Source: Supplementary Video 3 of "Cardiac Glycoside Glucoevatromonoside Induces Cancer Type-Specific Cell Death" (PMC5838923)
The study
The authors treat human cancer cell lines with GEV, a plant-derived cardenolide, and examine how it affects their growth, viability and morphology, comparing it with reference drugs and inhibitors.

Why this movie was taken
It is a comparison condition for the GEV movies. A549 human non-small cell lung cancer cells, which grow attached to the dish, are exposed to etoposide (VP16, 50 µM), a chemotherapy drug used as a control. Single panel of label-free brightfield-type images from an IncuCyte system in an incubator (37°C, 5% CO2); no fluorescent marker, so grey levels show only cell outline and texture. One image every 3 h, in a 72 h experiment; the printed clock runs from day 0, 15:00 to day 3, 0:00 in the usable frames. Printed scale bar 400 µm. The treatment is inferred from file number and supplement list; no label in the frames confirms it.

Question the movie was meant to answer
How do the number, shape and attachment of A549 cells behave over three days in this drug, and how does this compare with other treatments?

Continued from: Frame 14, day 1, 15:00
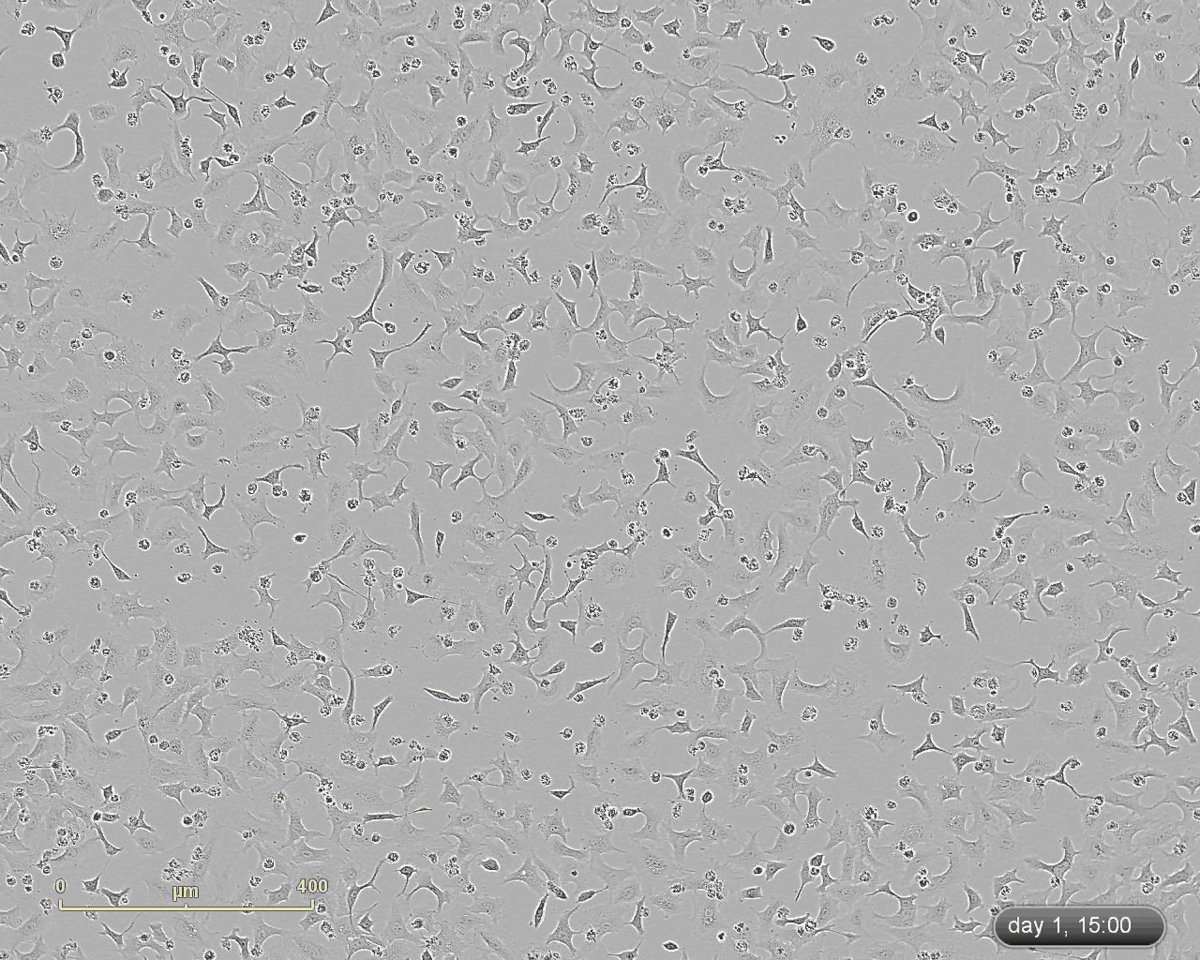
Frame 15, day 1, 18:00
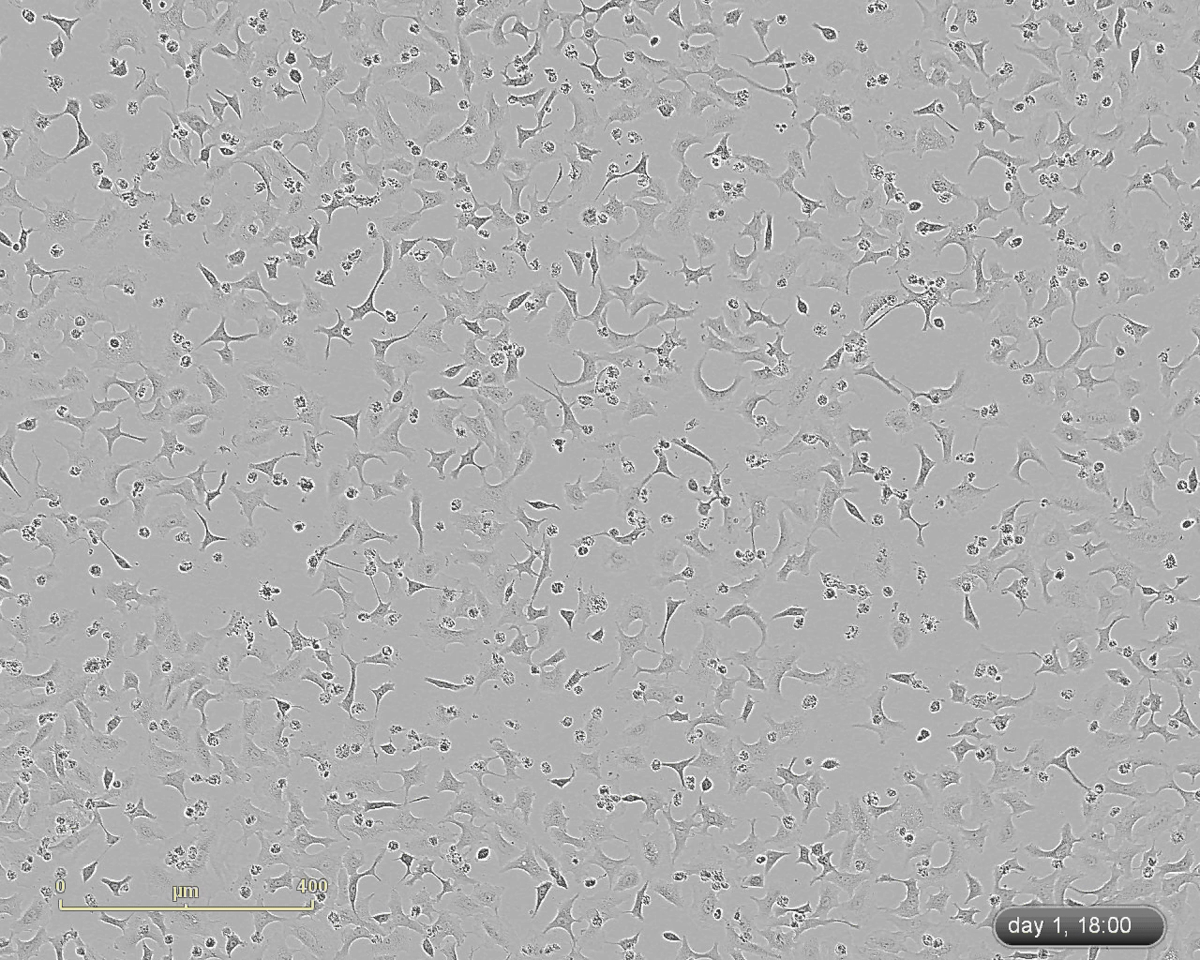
Attached A549 cells continue to fail singly, and here two nearby cells enter death from spread, non-beaded shapes. In the upper-left part of the culture, a branched, three-armed cell is gone, and two clumps of beads occupy its place. To its right, a polygonal cell gives way to a chain of beads beside a surviving dark star. Lower down, two flat neighbours shrink to small compact bodies, one knobbly, still close to where they were spread. Apoptosis fits all of this, with contraction and fragmentation caught at different stages, though the compact pair could still recover.

Tension also reshapes survivors. A thick crescent straightens into a taut, narrow-waisted strand, probably after losing one anchor, while a dark, forked cell spreads into a paler, longer form. The four-pointed cell, the long bridge and a large flat cell carrying a round dark body, either engulfed or lying on top, all persist. No division is identifiable and gaps stay open, so loss still appears unmatched by growth.

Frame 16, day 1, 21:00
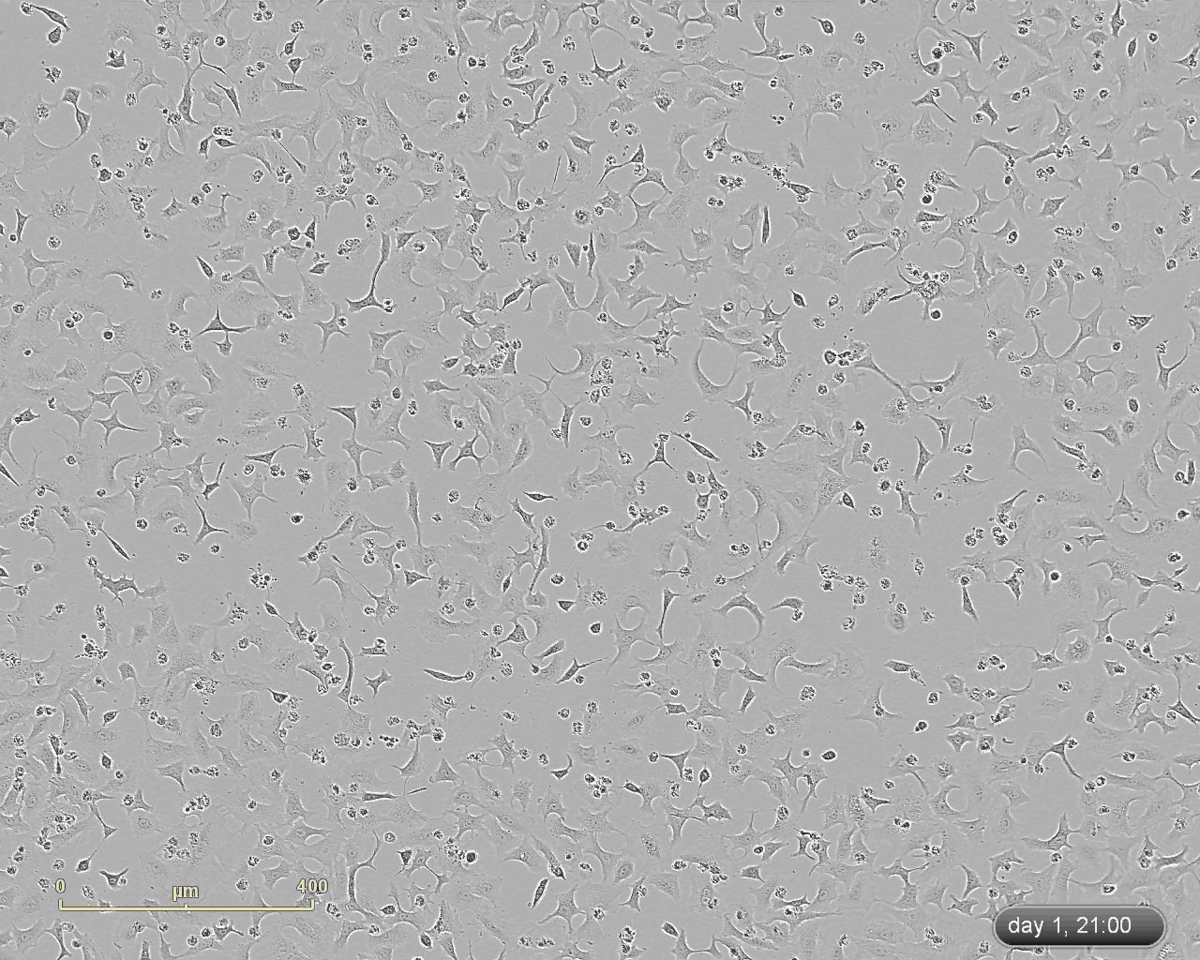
The surviving A549 cells can re-establish adhesions even after severe contraction. In the upper-left part of the culture, a compact dark cell flattens into a pale polygon, and a knobbly body to its right becomes a pointed wedge beside beads. These are probably the compact pair whose fate I left open, so at least one apparent collapse is reversible. The dark star above them also spreads into a paler, three-pronged cell as the adjacent bead chain breaks up, probably through detachment or drift.

Retraction continues next to this recovery. Two flat cells pull into crescents, one arching over a round remnant, and a long-tailed cell withdraws its tail into a short polygon. A small triangular cell instead extends down to meet its neighbour. Local competition between protrusion, tension and adhesion would explain these opposite changes.

Death also progresses: a small dark beaded body farther down opens into a larger fragment cluster, consistent with late apoptosis. No division is identifiable and gaps stay open.

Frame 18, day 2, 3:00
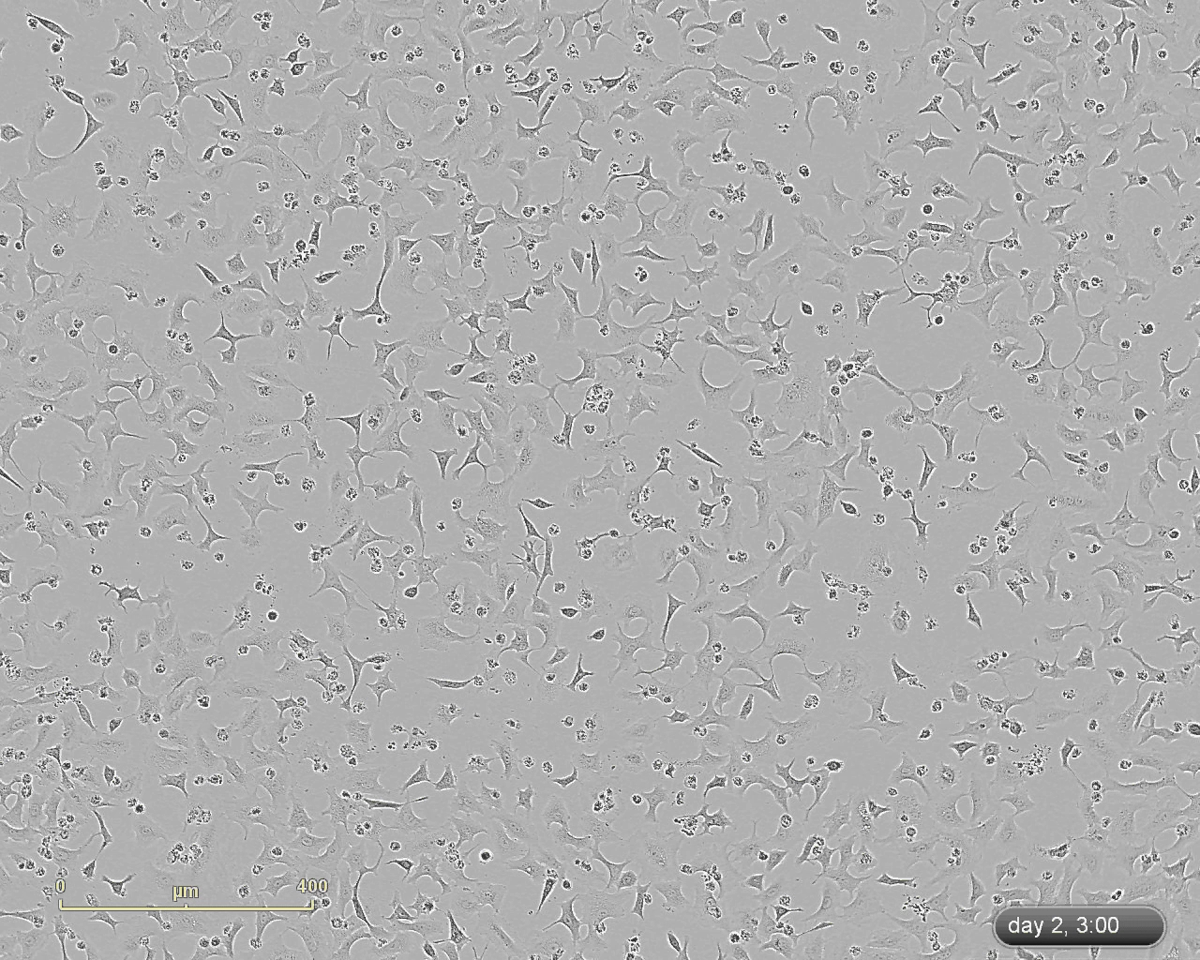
Surviving A549 cells are regripping the substrate nearly as readily as they lose it, while death continues one cell at a time. In the central group, a crescent collapses into a thin, long-tailed cell by 0:00, then broadens into a paler, flat shape by 3:00. A compact, branched cell above draws out long processes over the same 6 h. Actin protrusion and new adhesions therefore probably still form in these cells, although a static, damaged nucleus would not be visible here.

To the right, an elongated, bead-covered body becomes a smoother wedge. It may have respread, or the beads may have been a dead neighbour's fragments that detached, so a knobbly surface alone is weak evidence of death.

Apoptosis remains the likely end for others. Toward the lower right, a flat, pale cell becomes a tight cluster of beads by 0:00, which scatters into fine fragments by 3:00, while the dark, branched cell touching it only shortens and stays attached. Here the flat cell died before its contracted neighbour, so contraction is a poor guide to which cell goes next. The large crescent, dark spindle and long bridge persist. No division is identifiable and gaps stay open, so survival still looks non-expanding.

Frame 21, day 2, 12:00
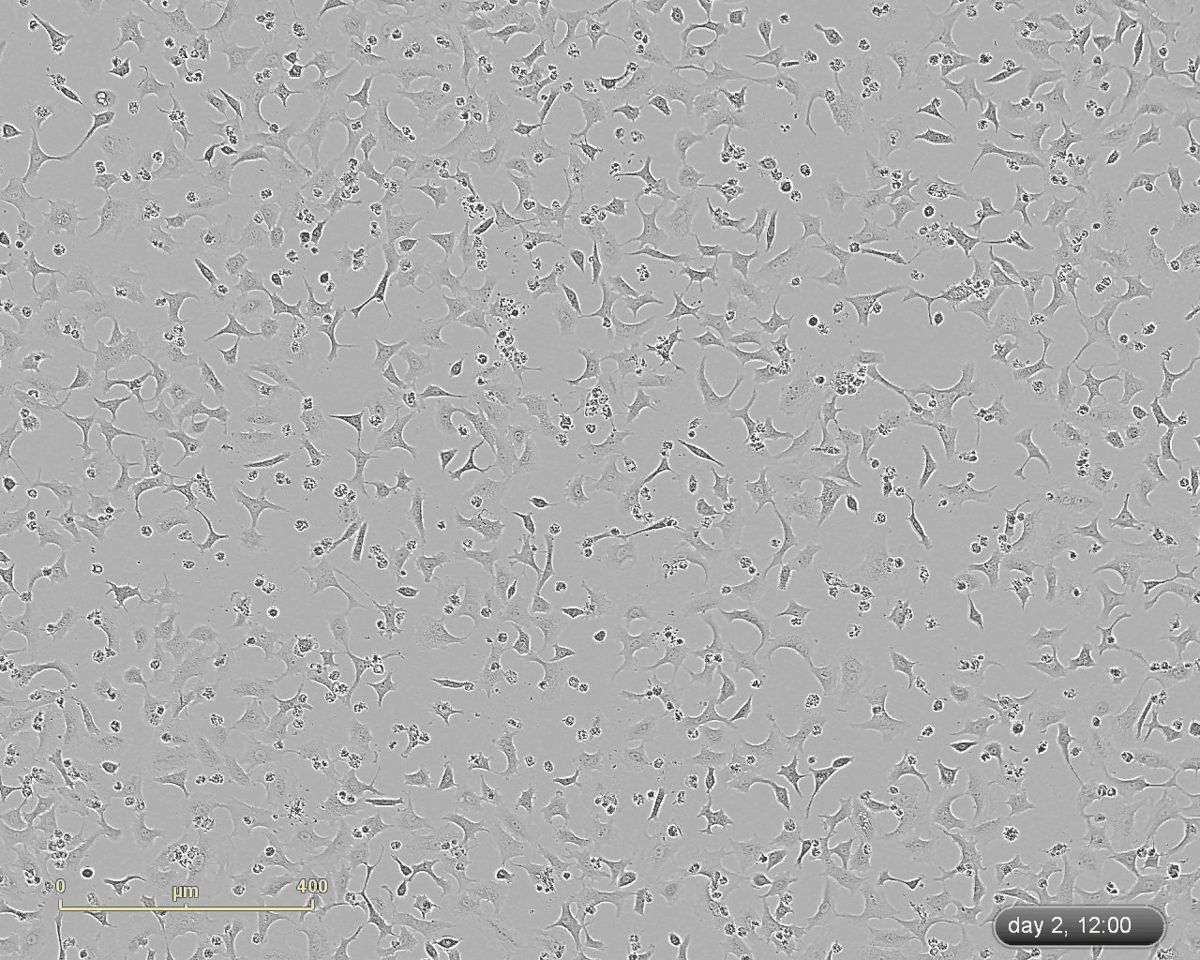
The A549 culture keeps losing single cells while survivors change their grip. In the central group, a dark, spiky cell still intact at 6:00 gives way to a cloud of beads by 9:00, which scatters by 12:00. Fragmentation within one interval fits apoptosis. Beads also accumulate at the end of the long bridge, probably from a dying neighbour, yet the bridge holds. The fine fragment cloud seen last time has largely dispersed, so remnants still leave the count.

Among survivors, the large crescent, stable for much of the movie, tightens into a deep U, probably because contraction has outpaced its adhesions. A tall, thin cell shortens late. Lower in the central group, a bead-covered, branched body smooths into a taut strand, and a star beside it draws out a long process, again showing that a knobbly outline need not mean death.

No division is identifiable and gaps stay open, so survivors remain mechanically active without visible expansion; arrest is likely but unproven.

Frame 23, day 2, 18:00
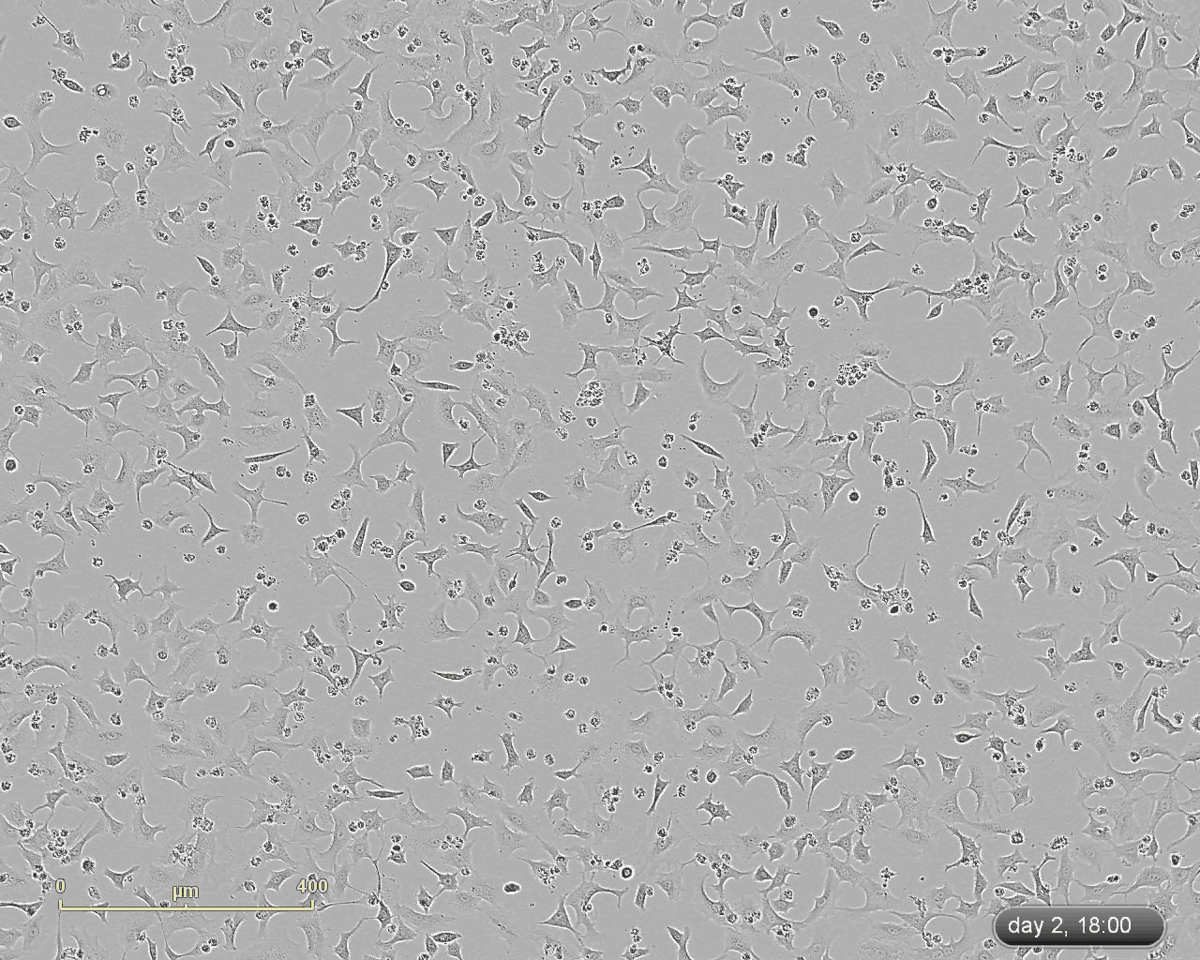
The A549 cells continue to die singly, and a cell that has held on in a contracted shape for most of a day can still let go quickly. In the central group, a dark, pointed cell with beads at its tip, attached in that form since about day 1, 15:00, pulls in to a short wedge by 15:00, and by 18:00 only compact round bodies remain at its place. This fits adhesion loss followed by death within about 6 h, although the cell has not visibly fragmented. The taut strand just below, which had smoothed from a bead-covered shape, keeps its length and grip, so its recovery has lasted so far.

Other cells swap one grip for another. Toward the upper left, the long bridge between a star-shaped cell and its neighbour is gone by 18:00 and a bead cluster lies where the neighbour's process ran, yet the star stays attached, so losing one anchor is survivable. Beside the bead chain right of centre, thin processes lengthen, probably trailing from retracting bodies or remaining anchors.

The deep U, the dark spindle and the beaded bridge persist. One large fragment cluster also stays put, so not all remnants drift away quickly. No division is identifiable and gaps stay open.

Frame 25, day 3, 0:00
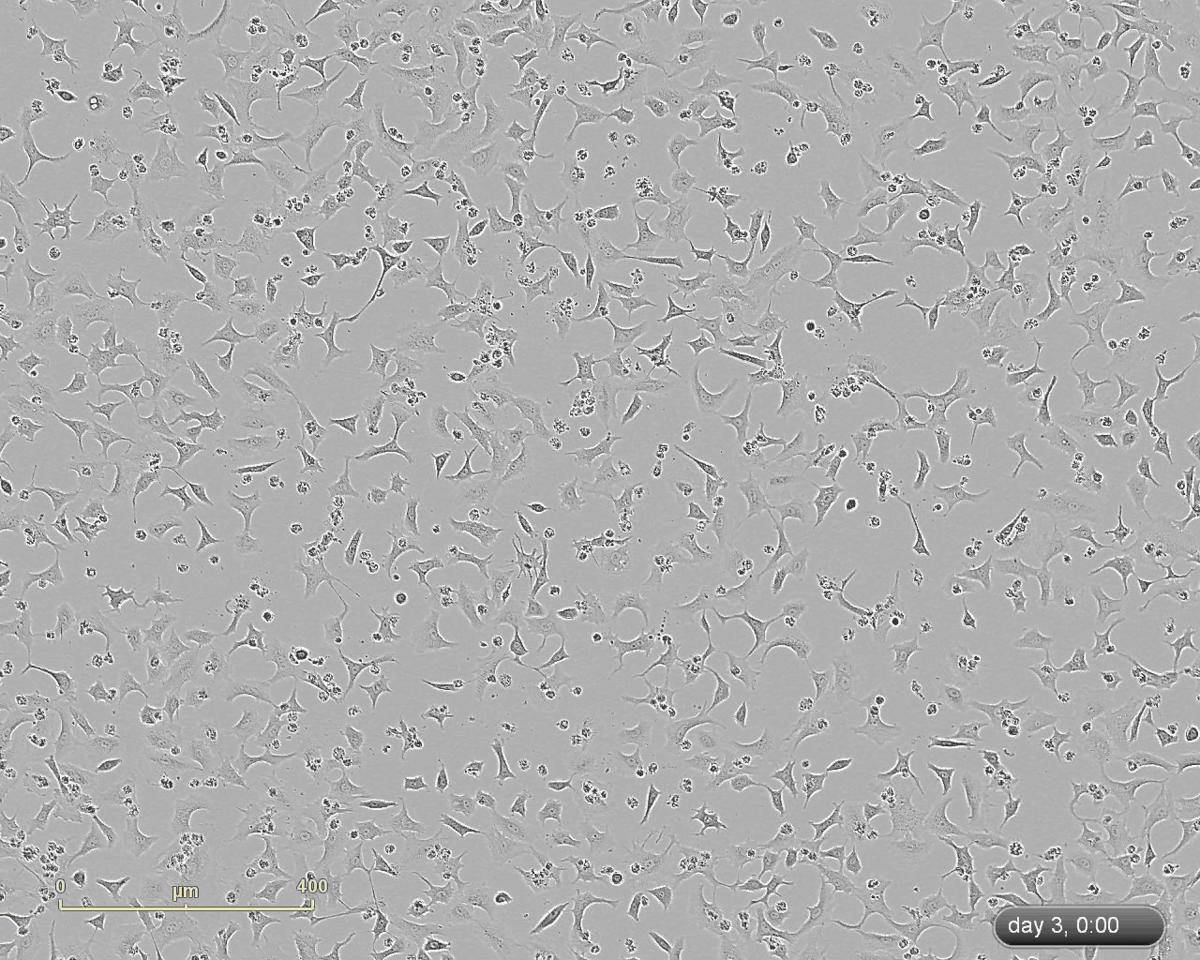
The A549 culture ends the usable record still losing single cells among survivors that remain mechanically active. In the upper part of the central group, a spread three-pointed cell narrows and darkens by 21:00, and a beaded cluster lies there by 0:00. Retraction followed by fragmentation within about 6 h again fits apoptosis. Lower down, the long bead-tipped strand that had smoothed on day 2 shortens by 21:00, then leaves a compact, knobbly chain, so its renewed stretching did not mean lasting adhesion. Whether it is dead is less certain, since knobbly cells have recovered before.

Tension and protrusion still balance in other survivors. The deep U keeps both arms, 48 h after it first appeared as a crescent, while a dark spindle lengthens to meet a neighbour. One thin process beside the bead chain right of centre also withdraws.

Many cells remain attached, but gaps stay open and no division is identifiable. Cells and remnants together cover about 57% of the field, as at day 0, 15:00, whereas the paper's untreated culture rises from about 57% at its start to about 80%. Blocked expansion is thus the clearest treatment difference; late death is not, because untreated cells also shed many round bodies by now. Damage-induced arrest with asynchronous death remains the likeliest reading, but without DNA, cell-cycle or caspase markers the mechanism is unproven.

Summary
A549 cells hold the dish through integrin adhesions, balancing actin protrusion against actomyosin tension. Etoposide, the drug listed for this movie, traps topoisomerase II on cut DNA, and the known outcomes are arrest or p53-linked and caspase-driven death; 50 µM cleaves caspase-3 in A549 within 16 h (PMC2099441).

At day 0, 15:00 most cells were spread polygons or spindles in a subconfluent layer, with beaded, apoptotic-looking bodies already present. Compact bodies had risen from about 50 at 6:00 to about 230, then reached about 320 by day 1, 0:00 and changed little afterwards, which probably reflects fewer new deaths, loss of remnants, or both. Cells died singly. A star-shaped cell, contracted since at least day 0, 15:00, fragmented and lost most of its body between day 0, 21:00 and day 1, 3:00; other cells died almost directly from a flat shape.

Survivors remodelled rather than expanded. Between day 0, 15:00 and day 1, 15:00 the layer shifted from flat cells towards concave, star-shaped and crescent-shaped ones, probably as tension outweighed protrusion. Some retracted cells respread, notably by day 1, 21:00. Gaps stayed open and no division was identifiable, which fits arrest plus asynchronous death.

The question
Number: the layer does not expand. Cells and remnants cover about 58% of the field at day 0, 15:00 and 57% at day 3, 0:00; living cells were not counted, so modest thinning is possible. Shape changes clearly, from flat and polygonal to contracted and star-shaped, mostly by day 1, 15:00, and this persists. Attachment fails cell by cell, yet many cells still hold at day 3, 0:00, so detachment is not wholesale.

Comparison with the paper's other movies: untreated A549 cells divide and spread from about 57% cover to about 82% by day 2, 12:00, with few dead-looking bodies at first, but those bodies rise steeply afterwards and outnumber the ones here by day 3. Late death therefore cannot all be credited to the drug, while the early wave and the missing growth probably can. In GEV (50 nM) most cells round up and cover falls to about 47%, so GEV rounds and loosens the layer far more than etoposide does. Each condition is one field, and the frames carry no treatment label.

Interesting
1. Contraction is sometimes reversible. Two compact, knobbly cells at day 1, 18:00 probably respread by day 1, 21:00, and another knobbly body of day 1, 12:00 put out processes by 15:00 and flattened by 18:00. This could be recovery from early apoptosis (anastasis) or simple adhesion cycling. Confidence is moderate that they respread, low on the cause. Imaging a caspase-3 reporter every few minutes would separate these.

2. Crescent-shaped survivors are long-lived. One large crescent persisted from day 1, 0:00 to day 3, 0:00, only tightening somewhat on day 2, so a few adhesions can apparently balance tension for two days. Confidence is high in persistence, low in mechanism. Vinculin and actin imaging, traction measurements and a ROCK or myosin II inhibitor would test it.

3. Dead-looking beads repeatedly lie against living cells. These could be engulfed apoptotic fragments, stuck debris, or a neighbour's death promoting retraction. Confidence is high in contact, low in engulfment or causation. A pH-sensitive dye on dying cells, confocal imaging and adding labelled apoptotic bodies to healthy A549 cells would help.

